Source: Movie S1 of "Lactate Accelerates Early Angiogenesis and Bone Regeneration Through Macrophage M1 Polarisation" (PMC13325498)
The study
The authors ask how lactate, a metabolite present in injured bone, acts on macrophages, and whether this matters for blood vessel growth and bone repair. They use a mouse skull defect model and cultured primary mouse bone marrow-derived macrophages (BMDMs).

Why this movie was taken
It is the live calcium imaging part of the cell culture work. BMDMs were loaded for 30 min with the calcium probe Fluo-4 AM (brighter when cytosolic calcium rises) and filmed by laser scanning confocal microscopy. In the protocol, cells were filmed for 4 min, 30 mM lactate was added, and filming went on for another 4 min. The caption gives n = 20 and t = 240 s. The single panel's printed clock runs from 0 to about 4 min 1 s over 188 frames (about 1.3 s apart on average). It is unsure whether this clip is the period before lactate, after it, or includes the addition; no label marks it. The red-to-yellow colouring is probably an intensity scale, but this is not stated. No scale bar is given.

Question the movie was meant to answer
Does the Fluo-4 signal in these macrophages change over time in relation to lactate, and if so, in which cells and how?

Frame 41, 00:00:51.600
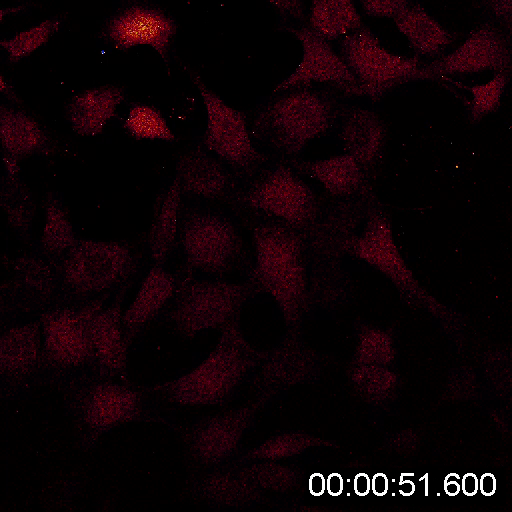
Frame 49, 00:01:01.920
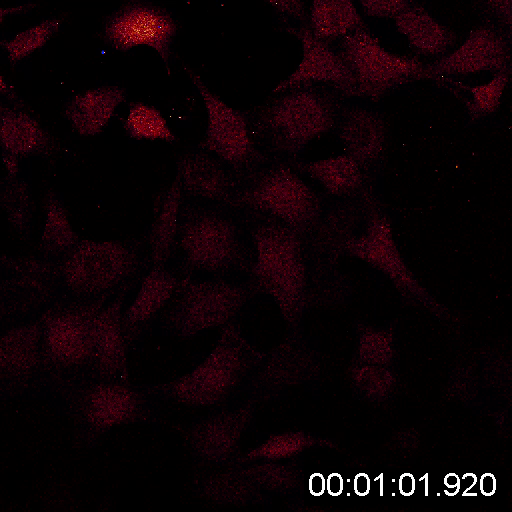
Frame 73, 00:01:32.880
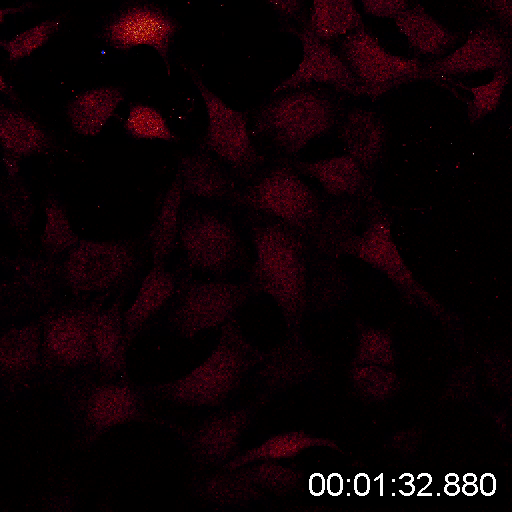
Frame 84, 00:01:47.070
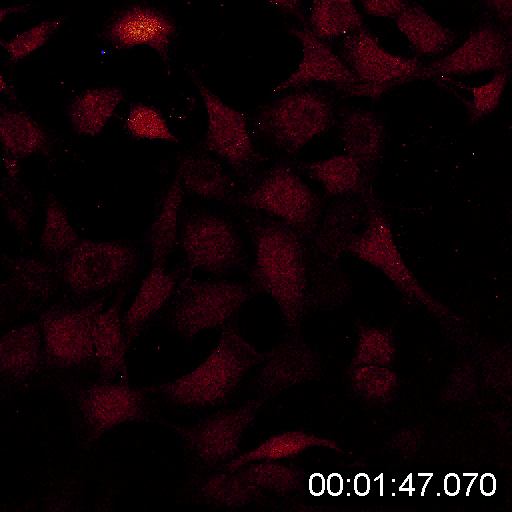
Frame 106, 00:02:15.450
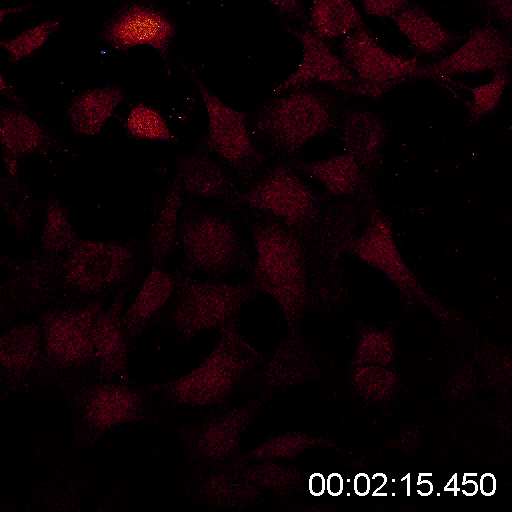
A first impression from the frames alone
One macrophage makes a slow calcium plateau, about 70 s wide at half height, while touching cells stay out of it. Seen: Fluo-4 signal in this cell climbs from about 0:52 while adjacent cells dim. It reaches more than twice its starting level relative to them by about 1:06, stays raised until about 1:56, and falls along the whole body by about 2:13 without the outline moving. Known: a single store release is usually cleared within tens of seconds, so a plateau this long suggests continued entry or release. Inference: the event is private to one cell, slow and plateau-shaped rather than a spike, with no transfer to touching neighbours. It could be spontaneous store-operated entry, a mechanical or adhesion-linked signal, or a rare response by one susceptible cell. The culture-wide dim-and-recover cycle overlaps it, but neighbours at the same field position move the opposite way during the rise.

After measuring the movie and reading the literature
One macrophage keeps calcium high for a minute
Among 45 measurable macrophages whose calcium-dye glow mostly rises and falls together, one spindle-shaped cell glowed more than twice as brightly as expected for about 66 seconds; the cause, and any link to lactate, could not be tested.

Macrophages are known to fire calcium transients one cell at a time, lasting seconds to minutes. I asked whether one spindle-shaped cell near the bottom edge really holds a long plateau while its neighbours do not. What cannot be tested comes first: there is no z-stack, reference dye, vehicle control or second movie, so neither the cause nor any link to lactate can be decided.

The brightening is real, in 1 of 45 measurable cells. Against three neighbours the cell goes from 1.09 to about 2.7, with a half-height width of 67 s. Against a prediction from the other cells, it stands 2.3 to 2.7 times too bright from 58 to 124 s. In 5 of 5 comparisons with later frames in which other cells look alike, it is 2.2 to 2.5 times brighter. Across 516 sliding windows in 43 other cells, the largest excess was 1.10.

Several measurements cut the other way. In the first 12 s, in a different focal state, this same cell was 2.29 times too bright, so focus can change it that much. Its raw peak barely exceeds its raw starting level. A thresholded area varied between about 590 and 900 pixels. However, the focal signature is strongest in neighbour 50, whereas the event is strongest in cell 49, and width and internal pattern are nearly the same in matched frames. I therefore favour a true sustained calcium rise, at about 80%, with a private height change at about 15%.

The claim about touching neighbours needs narrowing. Contact is not shown: the segmented gaps are 8 to 23 pixels. Cells 47 and 51 stay flat, but cell 50 gains up to 1.36-fold, later, and ends with the plateau. Its excess is larger than the nearby dark halo, yet cell 50 is also very focus-sensitive, so optical causes remain about even.

Calcium entry is plausible, because mouse macrophages of this type have store-operated entry, but nothing here identifies it.

The paper plots only a mean of 20 cells. By eye, that plot follows the movie's field-wide wobble, shared by 41 of 45 cells, with lactate near 0:18, where focus also shifts. A focus contribution to the plotted oscillation is a worry, not a proof.

The event is unreported in the source but of a known kind. A repeat with z-stacks, a ratiometric dye and a vehicle control would decide it.

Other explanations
1. Height or shape change of this cell alone: about 15%. For: it is strongly focus-sensitive early (2.29) and its thresholded area varied. Against: width, position and pattern nearly unchanged at matched states. Needs z. 2. Field-wide focus or synchronous cycle as the cause of the plateau: <3%. 41 of 45 cells follow the shared cycle above r = 0.8, but cell 49 stands out after its removal. 3. Noise, lateral drift, red saturation: <2%. Separate question, the weak cell-50 rise: optical spill, compression or residual focus about 55%; own or coupled calcium rise about 45%. Against spill: pixels >20 px from cell 49 gain up to 7.9 units versus at most 1.4 in the dark halo, and its ratio to cell 49's excess grows from about 0.07 (72 s) to 0.24 (118 s). For: mild fall with distance, shared ending, display mapping may hide spill in the dark, and cell 50 is the most focus-sensitive of the four local cells.

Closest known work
Nearest: PMC13206805 (opened by passages): individual macrophages in wounded fish larvae fire asynchronous transients averaging about 15 s; it states that macrophage transients last seconds to minutes and vary widely in vitro. Same: single-cell, whole-cell transients. Differs: in vivo, wound, shorter, no lactate. What is left as new: one 66-s plateau in 1 of 45 BMDMs in a lactate recording. Also opened by passages: PMC7402678 (only a subset of microglia active); PMC10791787 (rare somatic transients, 0.04 per min, Fluo-4 microglia); PMC11231831 (STIM1-dependent store-operated entry in mouse BMDMs, a possible source only); PMC7696671 (ATP/UTP-evoked calcium responses in a canine macrophage line, measured per well). Ten title/abstract searches found no report of single-cell plateaus in lactate-treated BMDMs; that is a limited search.

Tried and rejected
Field-wide brightness as the explanation: rejected by regression, matched frames and 516 placebo windows. Lateral drift and red saturation: rejected. Early focal signature as explanation: does not match. "Touching neighbours stay out": not upheld as worded, because contact is unproven and one adjacent cell shows a small excess. Spill into cell 50: argued against, not settled. Travelling wave in cell 49: right tip lags 6-7 s, but the tip is thin and dim. My earlier statement that the outline was unchanged was too strong. Control or paired recording: none deposited.

